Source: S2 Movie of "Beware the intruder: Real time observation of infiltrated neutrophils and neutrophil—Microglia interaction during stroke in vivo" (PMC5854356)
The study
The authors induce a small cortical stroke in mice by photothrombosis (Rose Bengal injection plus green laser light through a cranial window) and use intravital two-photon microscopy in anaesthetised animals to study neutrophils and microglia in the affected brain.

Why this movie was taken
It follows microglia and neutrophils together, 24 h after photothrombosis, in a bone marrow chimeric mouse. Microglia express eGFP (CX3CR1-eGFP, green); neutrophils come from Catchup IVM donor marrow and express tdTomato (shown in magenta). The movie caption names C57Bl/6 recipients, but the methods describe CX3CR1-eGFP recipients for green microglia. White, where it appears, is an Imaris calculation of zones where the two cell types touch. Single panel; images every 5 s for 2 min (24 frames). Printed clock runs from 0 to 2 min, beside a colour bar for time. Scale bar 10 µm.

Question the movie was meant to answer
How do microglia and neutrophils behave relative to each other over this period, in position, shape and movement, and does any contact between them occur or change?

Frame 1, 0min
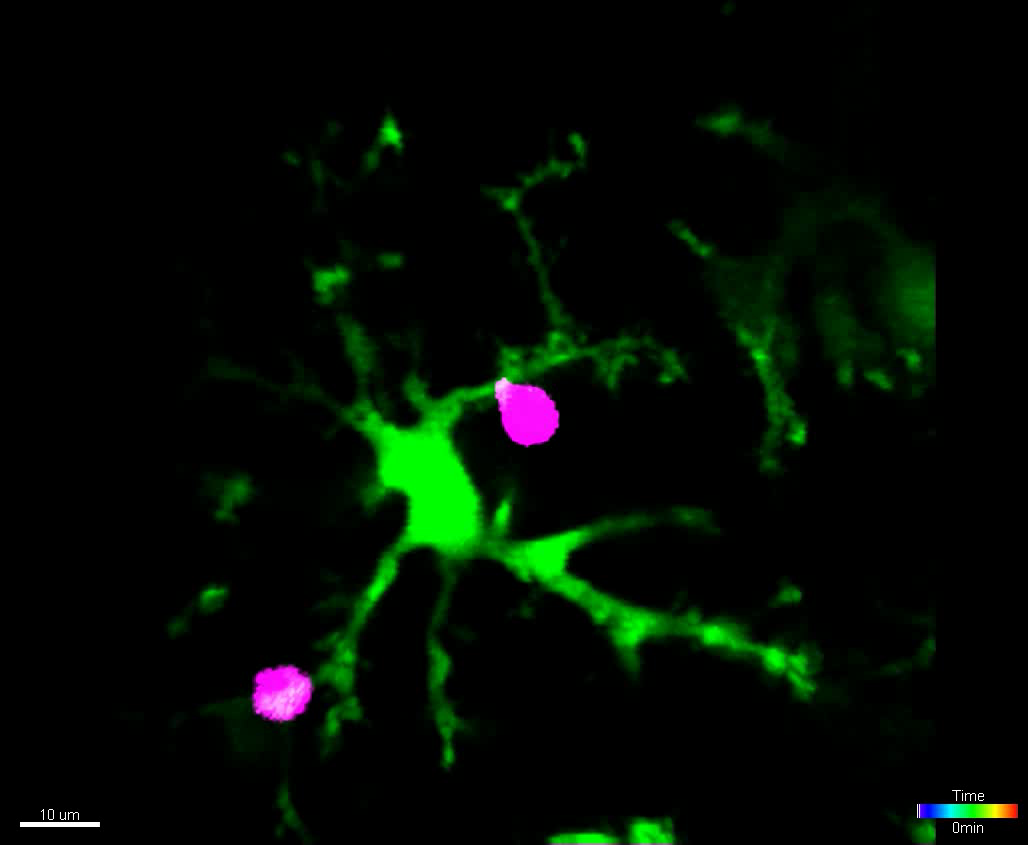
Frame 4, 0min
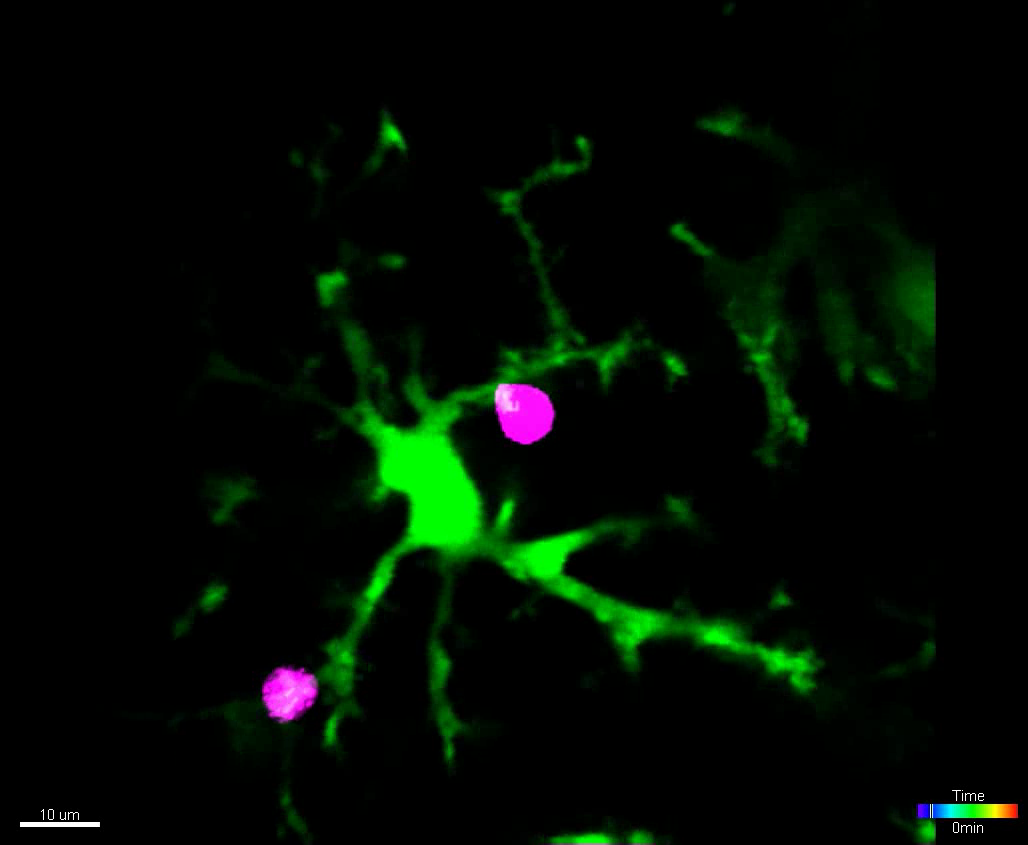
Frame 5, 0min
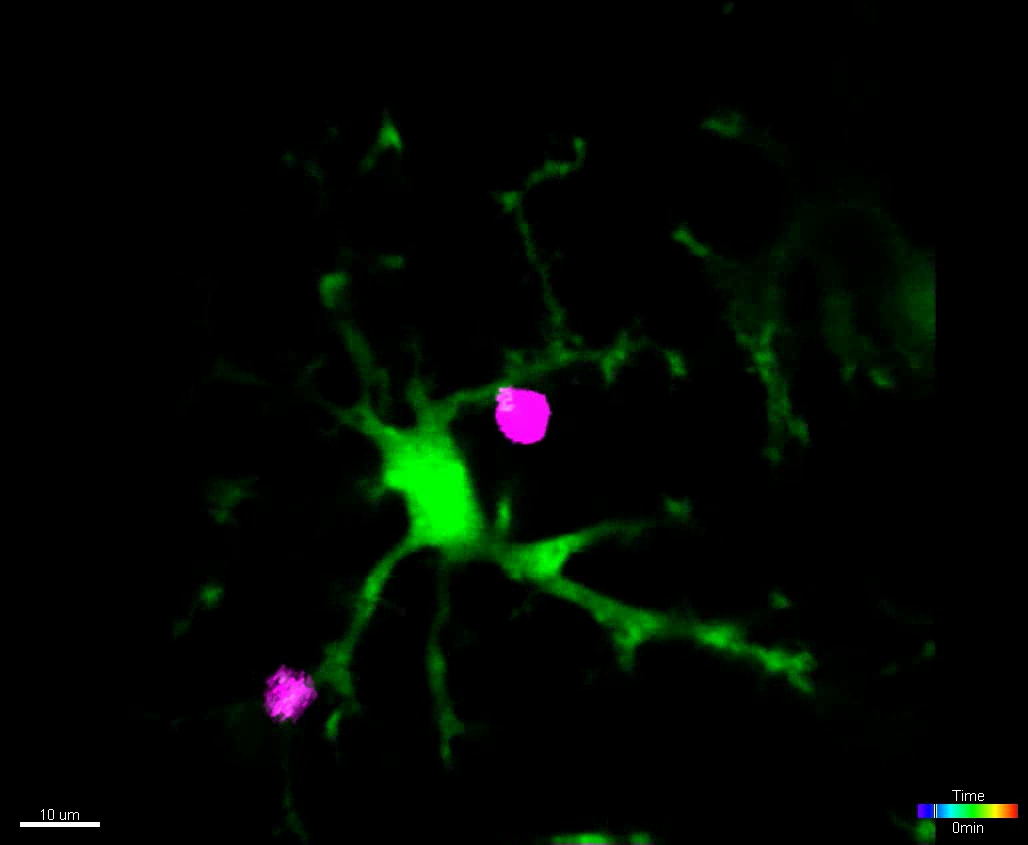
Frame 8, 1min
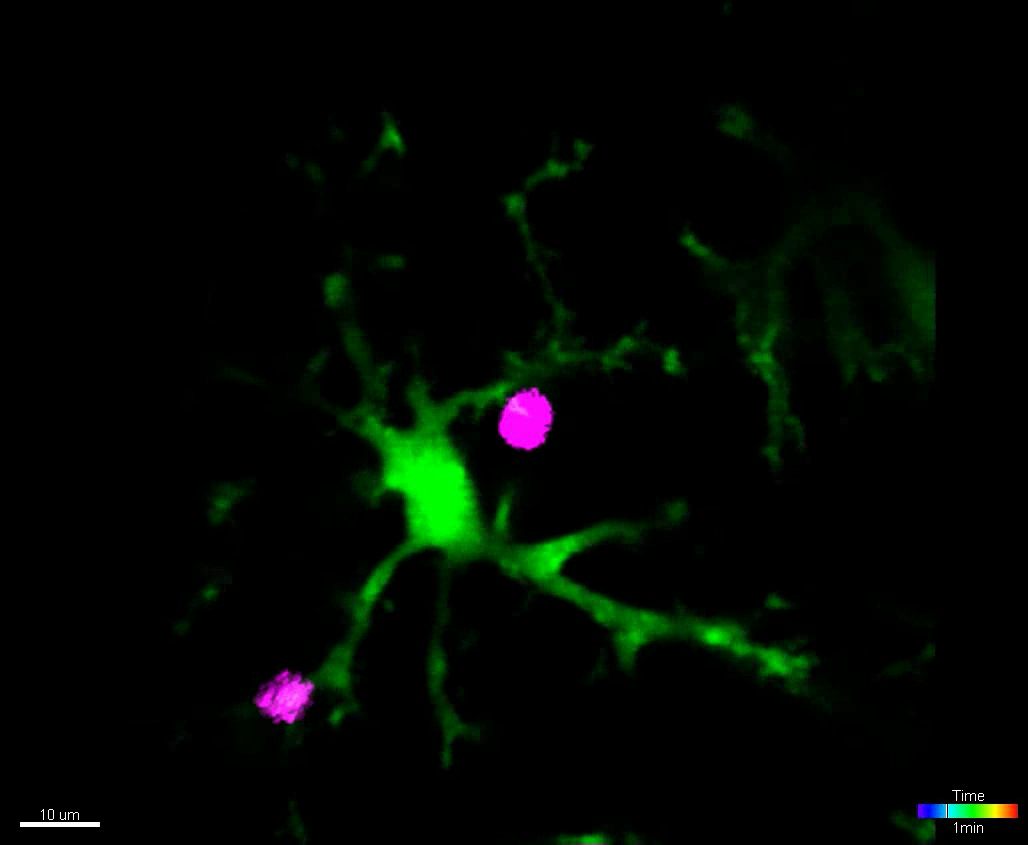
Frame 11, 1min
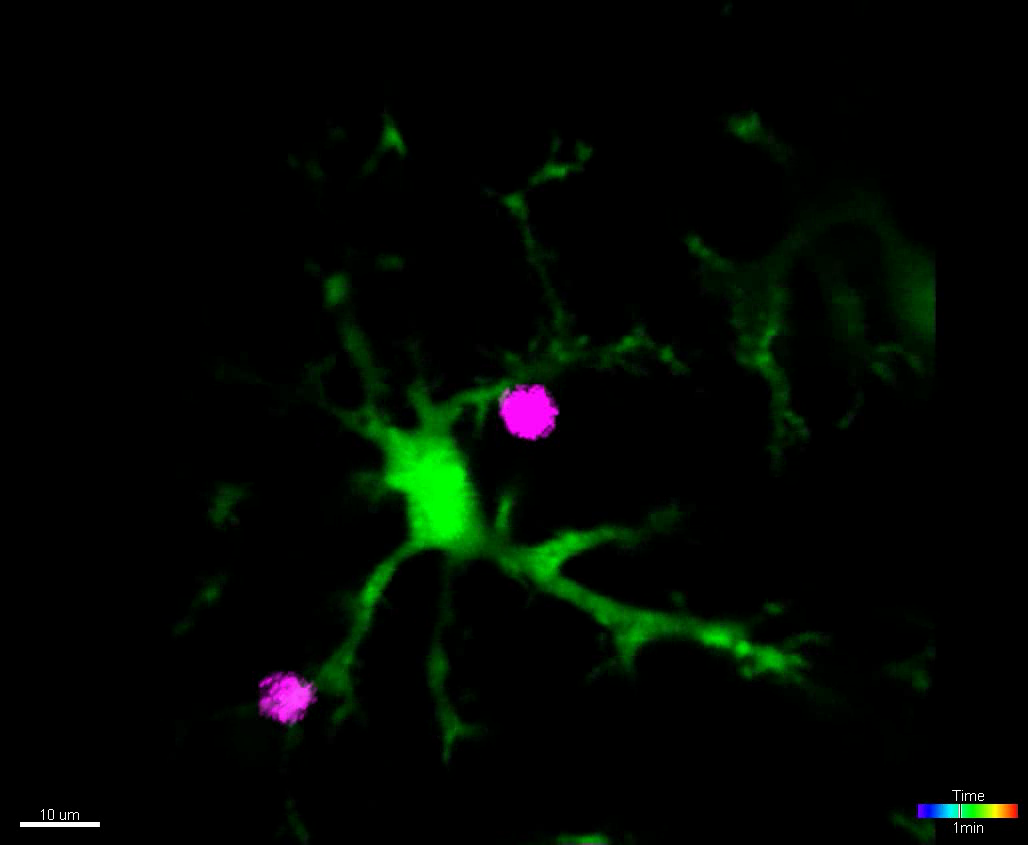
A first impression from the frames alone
Contact covers the face of the lower neutrophil, so it may be partly enclosed along the viewing axis. In the frames, calculated contact at the upper neutrophil sits on one corner. At the lower neutrophil it is spread across the body and centre, strongest in frames 1-4 and patchy but still present to the end, although the nearest thick process lies to one side. A side-on touch should mark an edge. Inference: a thin microglial sheet or cup above or below the cell would look like this, and no ring would be seen from the side. Established knowledge: microglia are reported to engulf neutrophils in stroke tissue, so an early or stalled cup is plausible. Alternatives are projection overlap, channel bleed-through, or eGFP material inside the neutrophil. The notes' 'no visible enclosure' may apply only to the imaged plane.

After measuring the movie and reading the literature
Contact over one neutrophil is mainly a strip
The "contact" drawn over the middle of one immune cell is strongest in a narrow strip joined to a branch of the neighbouring brain immune cell, with a weaker veil over most of the rest; the movie has no depth information, so a branch lying across the cell is more likely than a cup but a partial cup cannot be ruled out.

What cannot be tested comes first: there is only a rendered movie, without orthogonal views, and the caption gives no z-step. Enclosure along the viewing axis, and even true contact, cannot be shown from it. The claim concerns one neutrophil in one movie.

The reader's contrast is real. In 24 of 24 frames the lower neutrophil is greener than a contact-free reference over 59-83% of its footprint, while the upper neutrophil has a corner signal that is lost by frame 17. Neutrophils away from microglia in S1 and S3 show no such green in 0 of 153 cell-frames, so bleed-through is not the main cause.

Two parts make up the signal. The strong part is an oblique strip, 2.5-3.1 um wide on a 7 um cell, joined to the tip of a microglial process whose trunk is 2.1 um wide. This is what a branch lying over or under a round cell would give, and it explains central signal without a cup. The weak part is a veil over most of the rest. One sector stays at floor in all four time blocks, there is no ring, and coverage does not grow in 2 min.

The veil counts against a branch alone. It stops at the cell edge in 7-8 of 8 sectors, so it is not simply blur. A white overlay drawn only where both colours occur would be bounded this way, and red and green do rise together in the cell. So would a lamella moulded to the neutrophil, or eGFP inside it. The strip's early axis is also steeper than the line to the process tip, and whether it follows the neutrophil or the tissue was inconclusive. I have therefore raised the partial cup to about 20% and lowered the branch to about 55%.

The greater strength in frames 1-4 is largely a field-wide step in green between frames 4 and 5. Broad overlap is not special to this cell: 55 of 174 microglia-touching cell-frames in S1 and S3 reach the same coverage, though those movies may share a field.

The paper uses S2 for contact lasting minutes, and shows engulfment in other cells with several angles or orthogonal views (Fig 2A', C, D). The nearest other paper opened, PMC6513908, shows microglia wrapping neutrophils after stroke in fixed 3D tissue. Cup or branch, the biology is of a known kind; only this cell's geometry would be new, and it is unresolved. Orthogonal views of the raw stack, if one exists, would decide.

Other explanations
1. Partial cup or one-sided lamella above or below, about 20% (raised from 10%). For: veil over 59-83% of the footprint, bounded by the cell edge; engulfment is real in this tissue; 0 of 153 isolated S1/S3 views show even 5% coverage, so the reader's second refuting condition was not met. Against: strongest signal is a strip, one sector at floor, no ring, no growth.
2. Overlap in depth with no contact, about 15%. For: z sampling not stated; broad overlap is common beside microglia (55 of 174 touching cell-frames in S1 and S3). Against: nothing decisive.
3. eGFP material inside the neutrophil, about 5%. For: confinement to the footprint. Against: strip continues into outside process signal.
4. Bleed-through or rendering floor as the main cause, under 5%. For: G rises with R, and a small floor exists in the separated upper cell (G 2 to 12 across R bins). Against: at the same R the lower cell is about three to five times greener; isolated cells 0 of 153.
5. Fading as release of contact: mostly a field-wide step; the slow remainder may be separation, focus or drift.

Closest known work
Nearest: PMC6513908 (opened, passages): microglial processes surrounding leukocytes, 3D phagosomes wholly wrapping them, and CX3CR1-gfp/Catchup reporter mice 1 day after MCA occlusion; it scores surrounded, touching and free leukocytes. Same kind of event as the proposed cup; differs in being fixed tissue with depth resolved. PMC5854356 (source, opened): lasting contact and uptake in the same preparation. PMC7753044 (opened, passages): live contact and apparent engulfment in LPS inflammation. PMC6670327 (Neumann 2008): not in the open collection, not read. Left as new: only the geometry at one cell, which is unresolved in depth.

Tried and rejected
Bleed-through as main cause: rejected. Field-wide dimming: explains most of the f4-5 drop. Ring: none. Blur of a branch as the source of the veil: came out against it, since the veil stops at the cell edge. Strip moves with tissue or neutrophil: inconclusive. Positive control: a neutrophil overlapped by a microglial body in S3 f29-31 gives 0.75-1.0 above G 30, so the count finds overlap, but it cannot tell a cup from overlap. The soma, left-strand and down-thread boxes in a check were poorly placed or faint and are not used.

